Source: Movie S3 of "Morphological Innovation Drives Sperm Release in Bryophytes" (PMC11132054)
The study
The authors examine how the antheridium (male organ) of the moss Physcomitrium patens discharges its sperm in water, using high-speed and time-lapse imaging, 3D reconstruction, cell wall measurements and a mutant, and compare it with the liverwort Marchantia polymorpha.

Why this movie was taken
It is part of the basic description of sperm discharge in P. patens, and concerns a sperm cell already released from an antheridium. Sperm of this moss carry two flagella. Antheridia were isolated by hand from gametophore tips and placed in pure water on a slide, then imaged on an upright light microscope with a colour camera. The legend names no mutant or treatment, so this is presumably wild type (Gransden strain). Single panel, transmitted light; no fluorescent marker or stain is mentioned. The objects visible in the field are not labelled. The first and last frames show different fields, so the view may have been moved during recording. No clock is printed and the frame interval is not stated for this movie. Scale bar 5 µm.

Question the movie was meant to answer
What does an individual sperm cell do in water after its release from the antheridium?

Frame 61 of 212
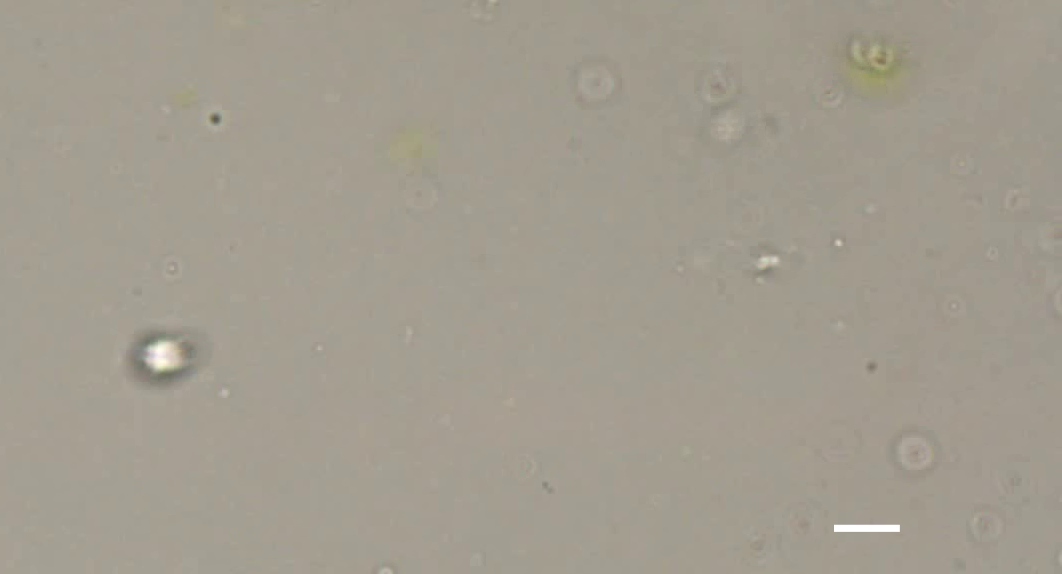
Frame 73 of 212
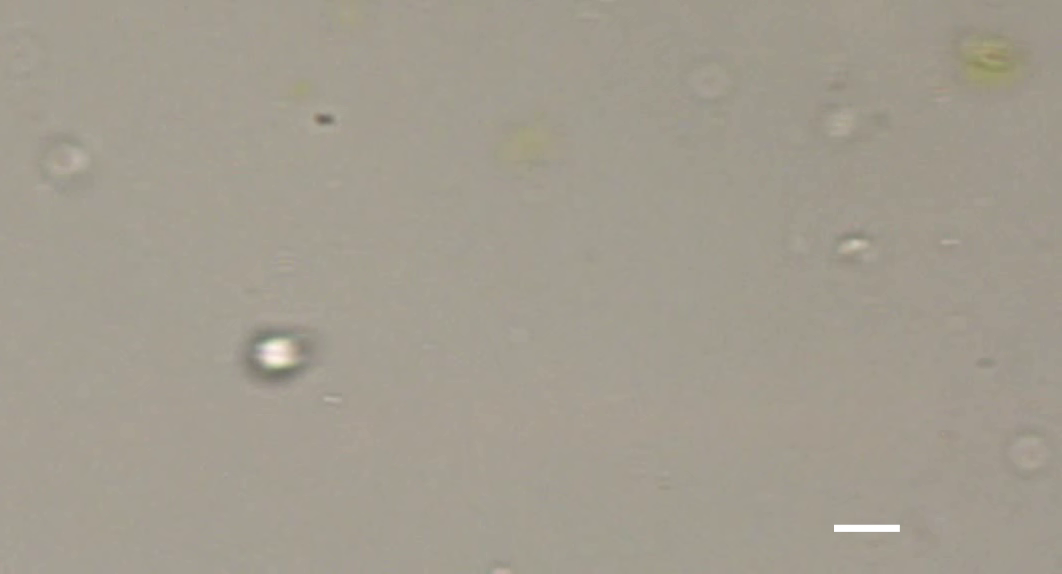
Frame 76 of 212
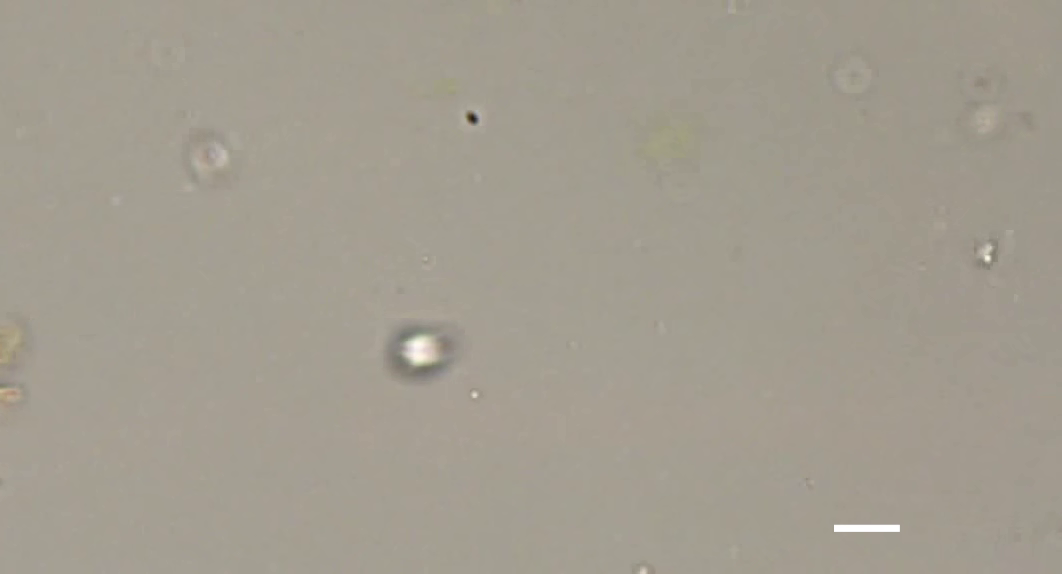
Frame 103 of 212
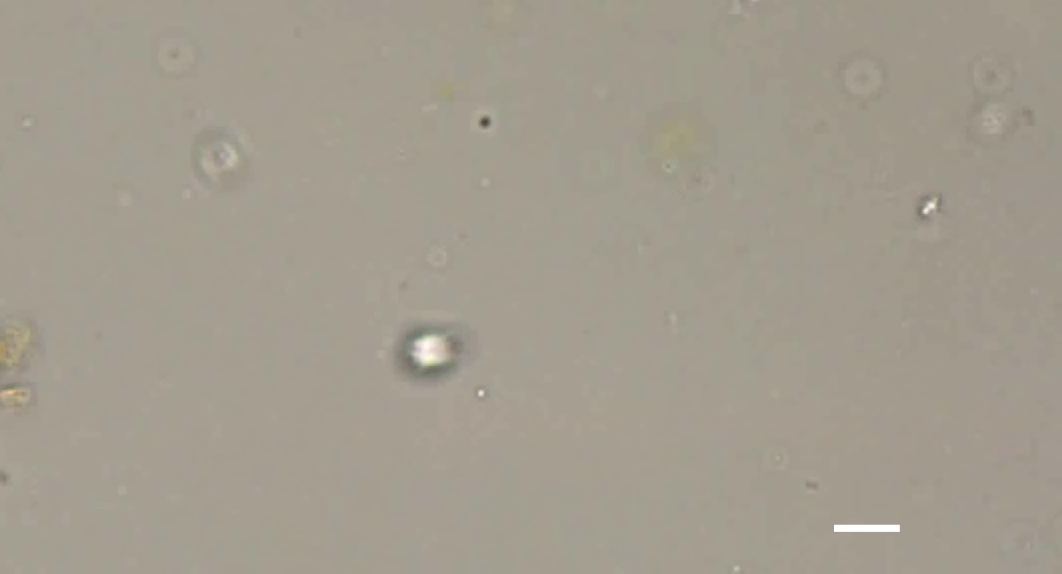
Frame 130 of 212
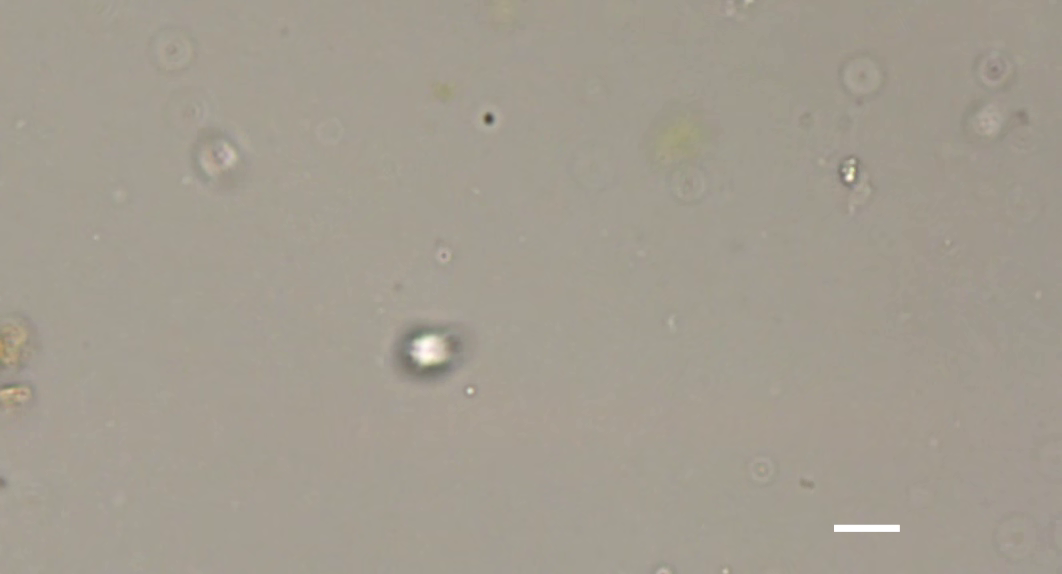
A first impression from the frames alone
Body and leading flagellum turn together as one slow, regular corkscrew. Seen: the cell's outline, the position of the pale knob ahead of it and its sideways swing repeat together about every 11 to 13 frames. Frames 79 and 91 look alike (bar with a pale patch behind), and so do frames 85 and 97 (open cluster with a pale disc ahead). Stationary neighbours show no such rhythm. Inference: the whole cell, flagella included, rotates as a nearly fixed shape, and the true flagellar beat may be faster and undersampled. The rhythm is either the counter-rotation of the body or an alias of the beat. The background says only that the sperm has two flagella, so how the cell advances is left unexplained.

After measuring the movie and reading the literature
One swimming moss sperm turns in slow cycles
In one free moss sperm, the coiled body, the faint filament ahead of it and the swing of its path all repeat together about every 12 to 13 video frames while it advances, most likely because the whole cell rolls as it swims.

What this movie cannot settle comes first. It holds one sharply seen free sperm, its frame interval is not given, and no faster recording exists here to exclude an alias. A test of simple in-plane turning excluded it only partly.

A moss sperm swims with two flagella, and the source paper says only that the released cell swims by vibrating them. In this cell, followed for frames 76-134 or about four to five turns, the motion is cyclic. Kept centred, its image becomes unlike itself after six frames, like itself after twelve, unlike at eighteen and like again at twenty-five. Frames 87, 99 and 112 show one pose; 86, 97 and 109 another. The direction of the pale knob ahead has a period of 12.5 frames, read by eye or by program, and holds against a null that allows for smooth motion (p 0.005 and 0.0025). The disc beside the body follows more weakly (p 0.04). The path swings sideways by 0.9 um at 13 frames. None of six static or blank places shows the image rhythm, and static objects move at most 2.3 px at this period, against 11.9 px for the sperm.

The turns lengthen, from about 12 frames to about 16, before the cell leaves focus. An earlier stretch of 14 frames showed no return, but is too short to decide.

I think the cell rolls about its swimming axis (75%, inferred). It comes back to its own orientation at lag 12 and not at lag 6, and the knob stays ahead while the cell advances. But turning one image in the plane makes half-turn views nearly as alike as full-turn ones (0.67 against 0.75), so a planar wobble remains possible. In Movie 2 one sperm held in the mass circles every 22-24 frames, which is a different motion.

The first reader's 'nearly fixed shape' is half right: the knob's direction follows the body, its distance does not. A faster in-and-out rhythm near 2.5 frames appears by eye but not significantly in the automatic knob readings.

Chlamydomonas, another two-flagellum swimmer, rolls at 1-2 Hz. At the 15 frames per second stated for the burst recordings this cycle would be about 1.2 Hz. The moss sperm papers I opened do not describe it. Figures 1, 2 and S1 do not plot it. So it is a new case of a known kind, in one cell, mechanism untested.

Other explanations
Planar or wobbling turn rather than roll about the swimming axis: about 12%. For: the rotation search; cells in Movie 2 circle in the plane. Against: steady advance, a knob that stays ahead, and similarity still highest at lag 12.
Alias of a faster body spin: about 8%. Against (inferred): it would need a spin within about 6-10% of a multiple of the frame rate while the cell slows. Not testable here.
Rhythm of the flagellar beat or its alias, with the body wobbling: about 4%. Against: the body passes through ring, cluster, bar and arch views that recur.
Drift, focus or compression: about 1%. Against: controls in checks.

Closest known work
PMC7617974 (passages opened), nearest: the biflagellate alga Chlamydomonas rolls at 1-2 Hz along a helix because its beat is not planar. Same: two flagella and, if 15 frames per second holds, a similar slow cycle. Differs: alga, high-speed, mechanism shown. Left as new: a measured cycle for one P. patens sperm, without mechanism.
PMC5424408 (opened; reference list aside): P. patens sperm protocol; no roll or beat described.
PMC8128824 (passages opened): P. patens control sperm scored as swimming or not; two anterior flagella, coiled nucleus.
PMC10729817 and PMC11809349 (abstracts only): rotation of free-swimming sperm as a known mode.
PMC4947347 (abstract only): corkscrew-shaped fern sperm.
Older accounts of spiralling bryophyte sperm probably exist (memory, not found by search).

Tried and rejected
Orientation from second moments of the thresholded body: too noisy for an angle trace. Hand-read radius/body correlation of -0.69: discounted, because radius is defined from body position. After removal of the 12.5-frame cycle, sideways motion of the body has further peaks near 10 and 16 frames (39 not repeated), as a changing period would leave, but several static objects also have significant slow peaks there, so no meaning is given to them. 44-frame rhythms in Movie 2: not stable between halves. My earlier statement that the views are not in-plane rotations had not been tested; the test supports it only weakly, so it is withdrawn. Frames 1-43 were viewed and not fitted.

